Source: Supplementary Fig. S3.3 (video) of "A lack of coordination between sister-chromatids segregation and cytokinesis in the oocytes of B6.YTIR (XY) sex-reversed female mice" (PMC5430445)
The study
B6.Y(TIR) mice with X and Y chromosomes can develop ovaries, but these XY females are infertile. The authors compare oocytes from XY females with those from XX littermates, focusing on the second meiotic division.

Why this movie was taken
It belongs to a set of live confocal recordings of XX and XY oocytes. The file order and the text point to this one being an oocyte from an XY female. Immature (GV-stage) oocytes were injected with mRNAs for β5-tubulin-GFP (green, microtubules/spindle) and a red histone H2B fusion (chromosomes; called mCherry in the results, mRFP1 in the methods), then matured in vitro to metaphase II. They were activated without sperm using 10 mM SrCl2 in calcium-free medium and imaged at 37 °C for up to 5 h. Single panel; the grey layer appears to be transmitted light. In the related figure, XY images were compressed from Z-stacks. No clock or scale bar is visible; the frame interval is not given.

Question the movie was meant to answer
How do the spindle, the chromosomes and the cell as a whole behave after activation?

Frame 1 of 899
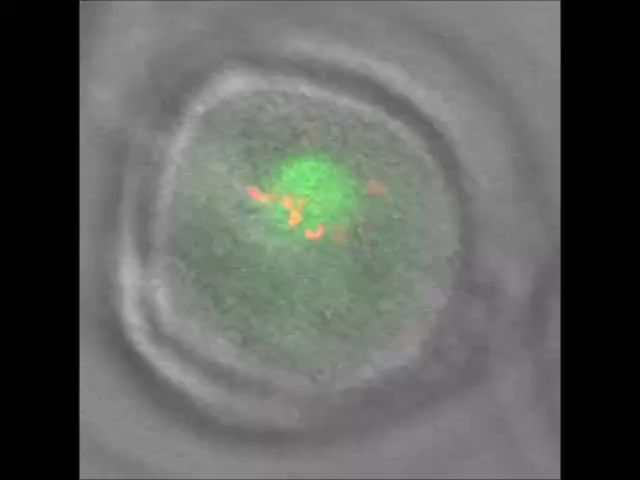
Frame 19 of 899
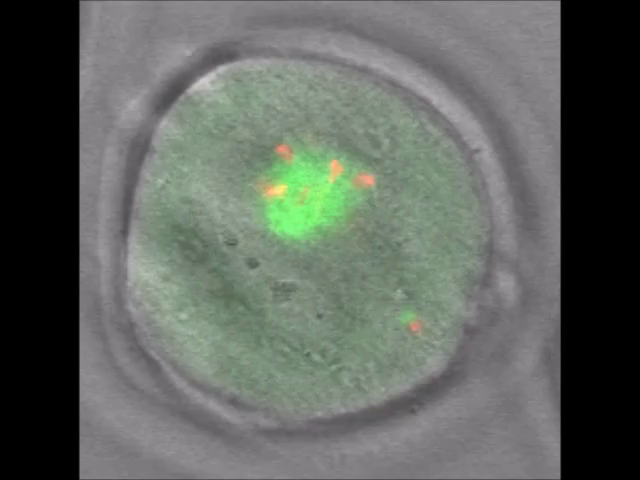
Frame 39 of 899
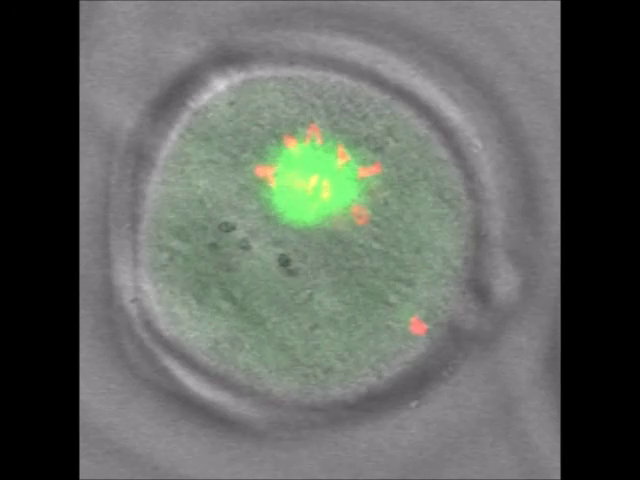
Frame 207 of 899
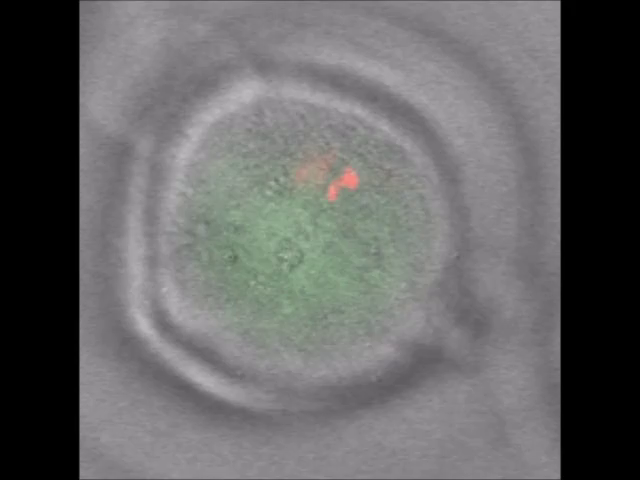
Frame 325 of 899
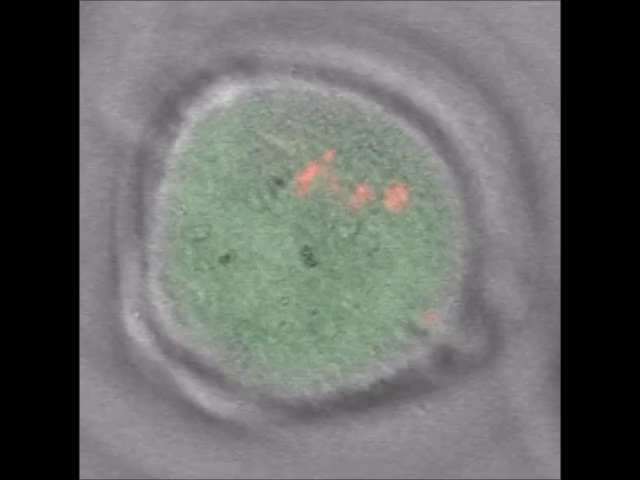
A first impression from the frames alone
Chromosomes gather while the spindle is bright, then spread apart once it is nearly gone. Frames: separate chromosomes (103, 129) become a few thick bars inside a still bright tubulin mass (154), and the tubulin then fades (180, 205). Unequal groups next spread wider than before (231, 257, 282), with no visible tubulin between them. Known: anaphase normally needs spindle microtubules, and chromosomes become adhesive at mitotic exit. Inference: adhesion or late congression could explain the gathering. The spreading needs another force, such as actin, cytoplasmic flow, sparse microtubules or elastic release of a failed anaphase. The order of events is the unusual part.

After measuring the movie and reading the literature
Egg chromosomes bunch, then disperse as spindle vanishes
In one activated egg from an XY female mouse, scattered chromosomes drew into a tight cluster inside a bright spindle, began to come apart while about 40% of the spindle signal was left, and kept drifting apart after no spindle could be seen, before forming several separate nuclei.

After artificial activation a mouse egg should split its sister chromatids into two sets on a spindle and expel one. In this XY egg that fails. I asked whether the chromosomes gather inside a bright spindle and spread only once it has gone. The tests that would name the force, actin or microtubule inhibition with labelled kinetochores, cannot be run on this file, and the whole sequence occurs in one of the three eggs opened.

The file plays whole depth stacks one after another, so neighbouring frames differ in depth as well as time. Rebuilt into 24 time points and matched to the 0, 50 and 60 minute panels of Fig. 6, the gathering is real. Chromosomes at first protrude around a rounded tubulin mass. Between roughly 30 and 50 minutes they move inward: projected area falls from 393 to 144 square micrometres, and the share inside bright tubulin rises from 53 to 98 percent. The result survives changes of threshold and depth calibration.

The second half needs correcting. By 60 minutes one group is detached and the mass has widened while 44 percent of the T5 spindle signal remains. Of the spreading up to 100 minutes, 35 percent is done by then and 45 percent follows 70 minutes, when a single thin tubulin streak persists; from 80 minutes none is detectable. The two outermost groups go from 16.5 to 24 to 28 micrometres apart. In the cited frames the spread exceeds the cluster, but projected area stays below the original scatter.

Up to T12 the chromosome disc widens along its long directions and hardly across its thin one. Against a purely in-plane reading, the thin direction also shrank during gathering, tilted in depth, and widened later. The spindle axis is unresolved, so sideways dispersal remains an inference.

In the other XY egg two sets part on a bright spindle; drift continues as the last tubulin goes, but only about 3 micrometres comes with almost none left. The one XX egg keeps a central spindle and shows no dispersal. Late drift thus repeats weakly, marked gathering not at all.

The paper prints the sequence as pictures and states that loosely aligned chromosomes failed to segregate and formed multiple pronuclei; the passages read do not measure or discuss the order. Multiple maternal pronuclei from a weakened spindle are known, and so is sideways chromosome repulsion in intact spindles. I read this egg as a failed anaphase with early spindle disassembly. What is new is a measured order in one egg; the late force is unidentified.

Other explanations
1. Multipolar or disordered anaphase launched on microtubules (about 25% as main cause; not exclusive). For: 35% of the spread and the first detachment occur with tubulin present; groups go several ways; XY1 separates on its spindle. Against: much of the spread follows tubulin loss; no separate poles seen.
2. Ordinary two-set anaphase seen end-on (about 10%). For: the red depth profile becomes two-peaked (slices 1 and 5 at T10). Against: at least five unequal groups (139, 39, 122, 97, 129 at T10), not two.
3. Chromatin adhesion as the cause of gathering (partial role). For: chromosomes merge into bars at T5. Against: chromosomes still separate already move inward at T3-T4, which fits late congression or spindle contraction better.
4. Rotation of a plate (under 5%). Against: 3D Rg falls and z spread does not rise at T5 (5.2 to 4.9 um).
5. Artefact of cycling focal planes, drift, bleaching or saturation (about 3%). Rebuilt stacks retain the event; saturation could hide an earlier tubulin decline.
6. Sparse microtubules after T8 below detection: not excluded.
7. Actin or cytoplasmic flow as the late force: untested here. The paper's Fig. 7 text reports altered actin/ARP2 in fixed XY eggs.

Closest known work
Nearest: PMC5430445 (source, opened at main passages): same egg and outcome in pictures. Left as new: only the measured order and distances.
PMC7162913 (opened at passages), nearest outside paper: mouse MII eggs in low-dose nocodazole; small spindle, failed segregation, and after IVF multiple fragmented maternal pronuclei. Same: a compromised spindle at meiotic exit gives unsegregated chromosomes and several nuclei. Differs: drug; in the live case all chromosomes leave in a polar body; no gather-then-disperse sequence in the passages read.
PMC11423871 (opened at passages): sideways repulsion between chromosomes in mouse MII plates through the microtubule network. Differs: needs the spindle, micrometre scale, metaphase.
PMC6680117 (opened at passages): 3D tracking of normal anaphase II. No spindle loss.
PMC8786303 (opened at passages): Ki-67 review; clustering at mitotic exit in somatic cells.
PMC2664963 and PMC10014578: search abstracts only.

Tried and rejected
Reading frames as a simple time series: rejected; they are cycling z-stacks. First spread measurement leaked the lower-right dot into the mask, giving false spans near 48 um; redone with a corrected mask. Clean two-set anaphase along depth: tested with z-profiles and 3D objects, rejected as sole account. Plate rotation: rejected. Tubulin bridge between groups: one streak at T7, none from T8; the same test shows the bright spindle at T5-T6. An earlier draft said over half of the expansion followed tubulin loss; the numbers give 45% after T7 and 27% after T8, so that is withdrawn. It also counted the whole 11 um drift in XY1 as post-spindle; most of it overlaps residual tubulin. The T18 peak in 3D spread is not relied on. Could not be run: actin or microtubule inhibition, kinetochore tracking, finer sampling.

